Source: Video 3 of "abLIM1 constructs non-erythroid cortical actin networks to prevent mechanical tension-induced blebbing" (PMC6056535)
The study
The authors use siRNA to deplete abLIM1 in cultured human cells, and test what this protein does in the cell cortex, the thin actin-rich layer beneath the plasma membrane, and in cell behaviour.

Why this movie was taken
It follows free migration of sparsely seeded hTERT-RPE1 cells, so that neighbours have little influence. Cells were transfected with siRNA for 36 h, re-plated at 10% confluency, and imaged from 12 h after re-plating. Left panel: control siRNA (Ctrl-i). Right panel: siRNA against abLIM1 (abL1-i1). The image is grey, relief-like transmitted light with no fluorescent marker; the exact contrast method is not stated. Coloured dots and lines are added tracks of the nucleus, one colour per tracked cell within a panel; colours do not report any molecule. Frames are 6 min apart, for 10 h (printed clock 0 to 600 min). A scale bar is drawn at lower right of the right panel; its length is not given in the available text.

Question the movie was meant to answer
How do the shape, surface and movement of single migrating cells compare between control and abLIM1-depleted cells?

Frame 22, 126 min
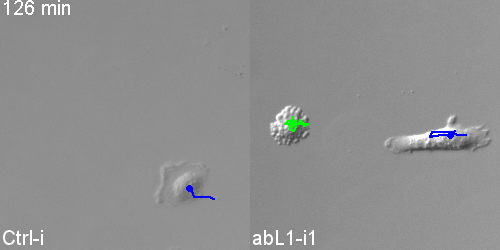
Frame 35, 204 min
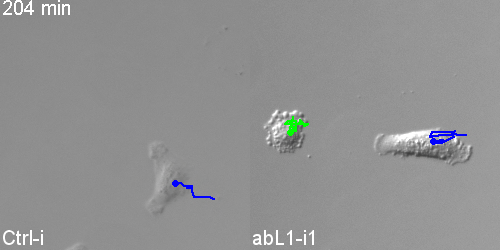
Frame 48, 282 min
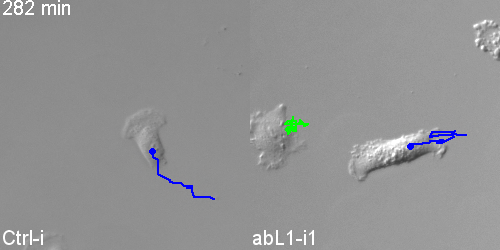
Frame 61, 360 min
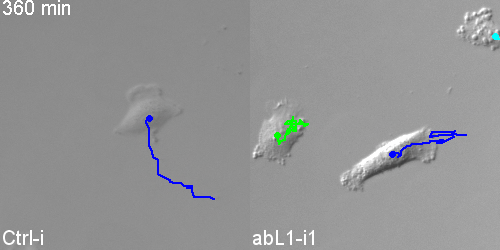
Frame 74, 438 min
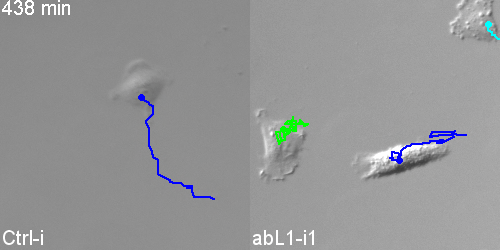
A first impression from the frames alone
Depleted cells lose direction along an axis but keep the axis itself. Seen: the spindle-shaped cell shortens or collapses repeatedly (about 84, 180 and 510-516 min) yet re-extends along nearly the same long axis, which tilts only gradually over hours. The neighbouring cell re-forms an elongated body along one axis after abrupt collapses at 432 and 522 min, although it changed axis freely in the first 100 min. Nuclei shuttle or stay local. Knowledge: retracting cells can leave adhesions, retraction fibres and matrix that guide re-spreading; thin strands are visible at 84 min. Inference: two layers of polarity separate here, with axial memory surviving while the choice of one front over the other fails. The notes describe competing ends but not this conserved axis.

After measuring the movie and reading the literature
Stalled cell keeps its long axis
One of two measured cells lacking the cortex protein abLIM1 shuttled back and forth for hours while stretched along roughly the same line, but it almost never became round and stayed attached, so no special memory of direction is needed to explain it.

The first reader proposed that abLIM1-depleted cells lose the choice of a front but keep a memory of their axis through repeated collapse. The tests that would decide this (labelled adhesions, microtubules and matrix, full detachment, many controls of equal elongation) cannot be run on this movie, so the cause is untested.

The visible pattern is real in one of two measurable depleted cells. After frame 22 the spindle cell's axis stays near 13 degrees with a spread of 9; orientation correlation is 0.78 after 5 h, whereas velocity direction is uncorrelated at every lag and net/path ratio is 0.27 against 0.86 for the one control. But two of its three named collapses are mere shortenings; only around 516 min does it approach a round outline, with attached tails still visible. Its axis also swings about 40 degrees up and most of the way back, and it kept a leftward front for a time.

The neighbour is weaker evidence. In both abrupt retractions part of it stays spread and its aspect ratio is 1.7 or more, while the panel border cuts it in many frames. Early on it turned about 85 degrees within three frames.

In all three cells, control included, the axis turns little while the cell is elongated (7-9 degrees in 30 min at aspect ratio 2-2.5) and much when nearly round (36-48 degrees). Movie 1 shows the same trend. Across four spindle shortenings the axis changes no less than in all frames. This fits the reader's own refuting condition, an elongated cell that never fully detaches.

Some measurements cut the other way. The single near-rounding of the spindle cell returned to the same axis, and the neighbour's scored rounding episodes turned by 22-40 degrees, less than chance would give, though the score missed the 85-degree turn and the control did likewise. At intermediate elongation the cells differ (5, 18 and 9 degrees). Weak footprint memory therefore remains open; the result says that memory is not needed, not that it is absent.

I favour shape continuity: partial retraction with an anchored remainder, then tip regrowth. The paper already reports oscillation around initial positions, poor directionality and bundles along the long axis. Footprint-guided oscillation, shape memory through retraction fibres and elongated cells that pulsate without direction are known. What remains new is the measured axis persistence of one cell.

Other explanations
1. Footprint memory (adhesions, retraction fibres or deposited matrix guide re-spreading). For: at 5 of 5 retractions, 65-75% of re-extended area overlaps the earlier outline; the neighbour's lower edge returns close to its former place within 6 min at frames 73-74; 5 of 6 rounding episodes turned less than 45 deg (above); footprints affect RPE1 migration elsewhere. Against: overlap is expected of any cell that stays put; nothing labelled; controls do the same. About 0.22 as a needed addition.
2. Internal axis from actin bundles or microtubules. For: bundles along the long axis after depletion. Against: unlabelled here; the neighbour turned about 85 deg at frames 14-17. About 0.08.
3. Measurement artefact (border cut, relief shading). For: real for the neighbour, frames 74-88. Against: the spindle axis is clear by eye and off the border after frame 20. About 0.05.
Specificity to depletion is untested: 1 control cell in this movie, AR above 2 in 11% of frames.

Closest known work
Nearest: PMC8257581 (opened): isolated epithelial cells oscillate on 1D lines and leave fibronectin/laminin footprints that guide later motion; milder in RPE1. Same: back-and-forth over visited ground. Differs: imposed axis, no abLIM1, no axis-after-retraction measure.
PMC7614879 (opened): retraction fibres and adhesions give daughters memory of the mother's shape. Differs: mitosis, full rounding.
PMC9395190 (opened): elongated cells with end-to-end contraction cycles; no directed motion without phase lag or after nocodazole. Differs: 3D matrix.
PMC8963884 (opened): Nucleus-Golgi axis and persistence in freely migrating RPE1; polar direction, not shape axis.
PMC6056535: source paper. Search on abLIM1, polarity and elongation: nothing closer in titles and openings.
Left as new: only the measured axis persistence of one free, abLIM1-depleted cell during shuttling.

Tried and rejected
Automatic tracking of the coloured nuclear dots stuck on old track lines for the depleted cells, so centroids were used; nuclear shuttling is judged by eye from the drawn tracks. Tip-tip anticorrelation in the spindle cell was weak (-0.08 at 6 min, -0.35 at 30 min). First segmentation of movie 1 crashed and was redone. The cyan cell is cut by the frame edge and was not measured. Stage drift was not measured separately. The rounding-episode score depends on its AR thresholds and missed the turn at frames 14-17.

